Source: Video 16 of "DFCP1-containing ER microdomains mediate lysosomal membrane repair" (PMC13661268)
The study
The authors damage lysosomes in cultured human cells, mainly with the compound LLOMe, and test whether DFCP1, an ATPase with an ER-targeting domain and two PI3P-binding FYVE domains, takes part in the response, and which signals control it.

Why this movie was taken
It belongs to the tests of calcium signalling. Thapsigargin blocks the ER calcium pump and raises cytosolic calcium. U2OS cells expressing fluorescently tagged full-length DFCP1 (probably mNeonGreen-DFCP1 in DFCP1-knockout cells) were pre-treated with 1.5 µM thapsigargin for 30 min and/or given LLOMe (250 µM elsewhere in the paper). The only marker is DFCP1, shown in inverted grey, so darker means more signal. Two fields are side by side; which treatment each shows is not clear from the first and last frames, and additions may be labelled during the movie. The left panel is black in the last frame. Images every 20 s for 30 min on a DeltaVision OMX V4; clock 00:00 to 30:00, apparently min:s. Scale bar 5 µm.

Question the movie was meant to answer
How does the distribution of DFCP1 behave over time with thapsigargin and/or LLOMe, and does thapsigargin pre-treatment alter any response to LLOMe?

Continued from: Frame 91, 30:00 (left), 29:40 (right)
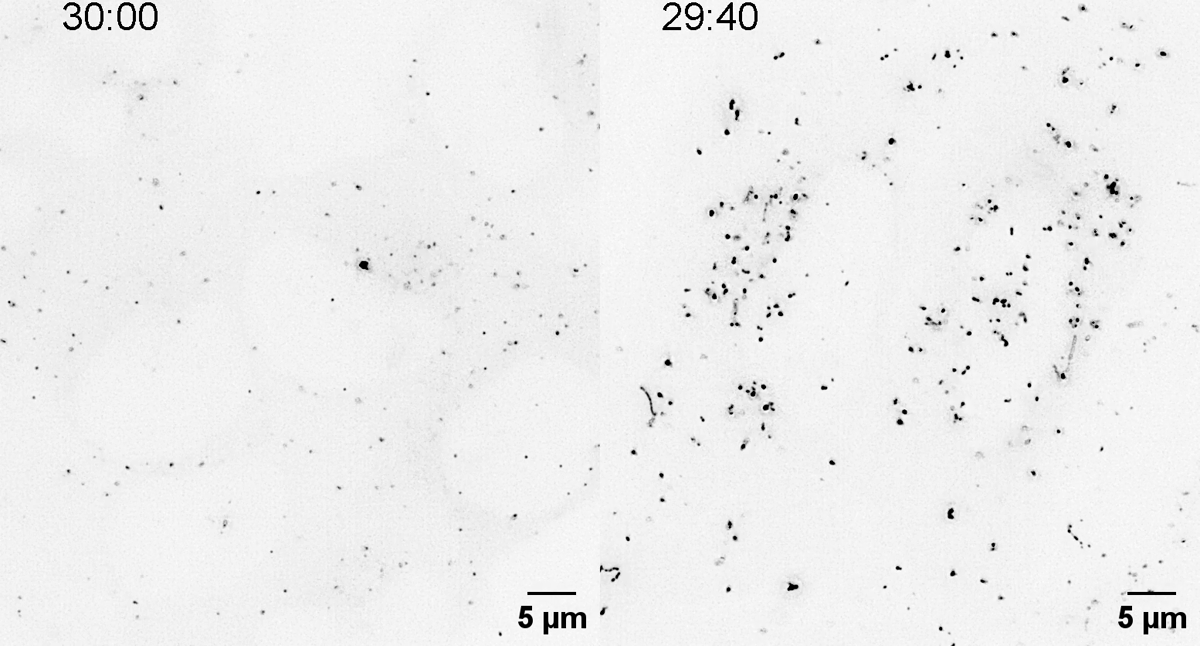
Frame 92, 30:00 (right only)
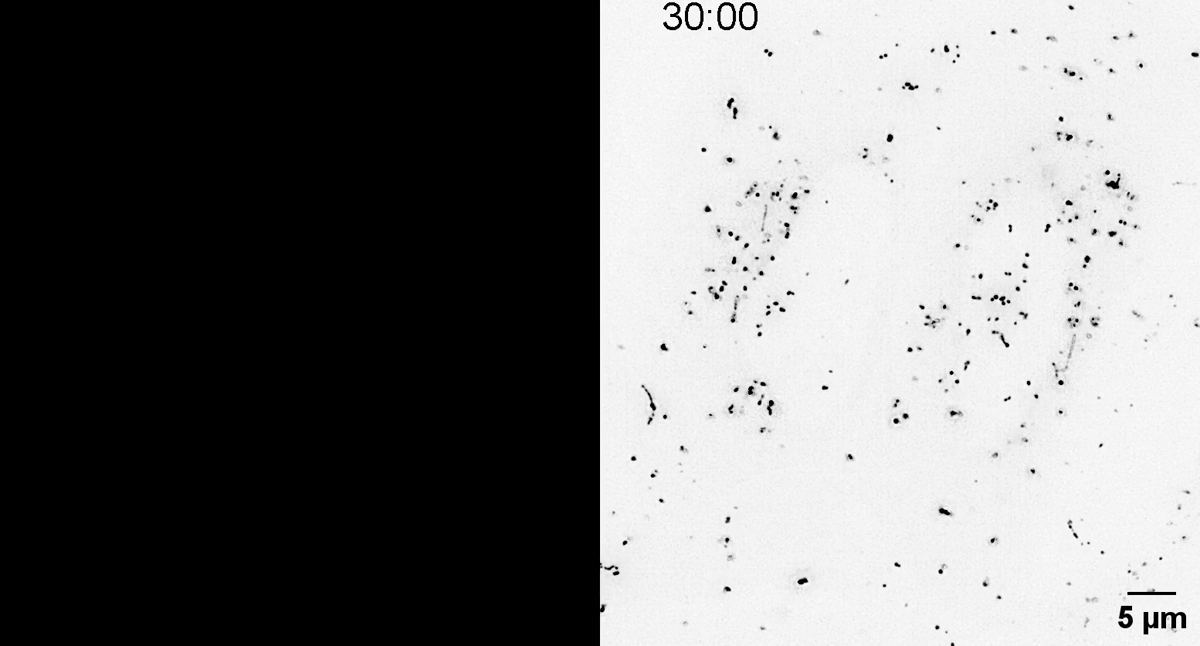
In the last 20 s, the LLOMe-treated cells keep DFCP1 on the same two kinds of structure, separate bodies and thin tubules, with no wholesale release. The tubule near the left cell's edge keeps its place at about 4 to 5 µm, still slightly curved, and the strand beside the right nucleus persists at about 4 µm. Short strands also lie among the bodies beside the left nucleus.

The left recording has ended, so its blackness says nothing about those cells.

Over the whole movie, strong DFCP1 bodies in the right field rose more than twofold, from about 70 at 09:40 to about 180 at 19:00, and then held. In the left field, spots faded without a labelled addition. The left cells, given no LLOMe, are probably the thapsigargin-only condition; if so, raised calcium did not drive new recruitment during imaging, though the many puncta at the start leave open an effect during pre-treatment. If the right cells were also pre-treated, as their similar starting level suggests, SERCA block did not prevent recruitment. Compared with LLOMe-only companion fields, the rise here came two to four minutes later and lasted longer, but single fields cannot show that thapsigargin caused this.

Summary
DFCP1 can bind ER and PI3P-containing membranes, so its redistribution may report signalling at damaged lysosomes, although it also coats lipid droplets. At 00:00, DFCP1 in both fields was split between a diffuse pool and puncta, and puncta were two to five times denser than in companion LLOMe-only fields before LLOMe. The right-hand cells had dense perinuclear clusters, which loosened before LLOMe was announced there, between 03:20 and 03:40. Fine puncta that appeared over the nuclei at 06:40 came with a focus change. Recruitment began at about 10:00 to 10:40: strong DFCP1 bodies rose from about 70 at 09:40 to 110 at 11:40, 150 at 15:40 and 180 at 19:00, then held. They increased about sixfold in the outer cytoplasm and about twofold around the nuclei, so this was net loading, with transport only reshaping it. DFCP1-positive tubules appeared from 17:00 and again from 25:40 to 30:00. In the left-hand cells, spots stayed small and faded with the diffuse pool, probably through bleaching, with no labelled addition before that recording ended.

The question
The movie answers partly. After LLOMe, DFCP1 in the right-hand cells loaded onto more than twice as many strong bodies by 19:00 and stayed there to 30:00. The left-hand cells showed no such change by 30:00. Given no LLOMe, they are probably the thapsigargin-only condition, so raised calcium alone did not drive new recruitment during imaging. The many puncta already present in both fields could be an effect of the 30 min pre-treatment, or of these particular cells. If the right-hand cells were pre-treated too, which their starting level supports but no label states, thapsigargin did not abolish the response. Their rise reached its halfway point about nine minutes after LLOMe, against six to seven in LLOMe-only companion fields. About 94% of the peak number of strong bodies remained at the end, against 11 to 55% in three matched fields. Whether thapsigargin delays or prolongs the response therefore remains open: these are single fields, the fading of the initial clumps masks early gains, and saturated display exaggerates persistence.

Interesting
First, DFCP1 marks tubules up to about 7 µm long that grow, bend and retract (17:00–20:00 and 25:40–30:00). I am fairly sure they are real structures, because they stay continuous over several images, but unsure whether they are lysosomal tubules or ER strands. A similar tubule appears in a LLOMe-only companion field, so thapsigargin is not required. Imaging DFCP1 with LAMP1 and an ER marker, with and without nocodazole, would test their identity.

Second, DFCP1 bodies stay strong in the right-hand cells although the diffuse pool falls by about four fifths in both fields; in the left-hand cells the spots fade too. Bodies could be replenished from the cytosol, offsetting bleaching, or be bright enough to stay saturated. Their summed signal falls by about a fifth after its peak. Confidence is low to moderate. Photobleaching recovery and unscaled intensity measurements would help.

Third, the new bodies are probably PI3P-dependent. In companion recordings, SAR405 almost abolishes DFCP1 bodies after LLOMe, and DFCP1 lacking its ER domain forms very few with thapsigargin and/or LLOMe. This favours ER engaging PI3P-bearing damaged lysosomes over lipid-droplet coating, with moderate confidence, since neither condition was tested in these cells. Adding SAR405 after thapsigargin, with lysosome and droplet markers, would decide.

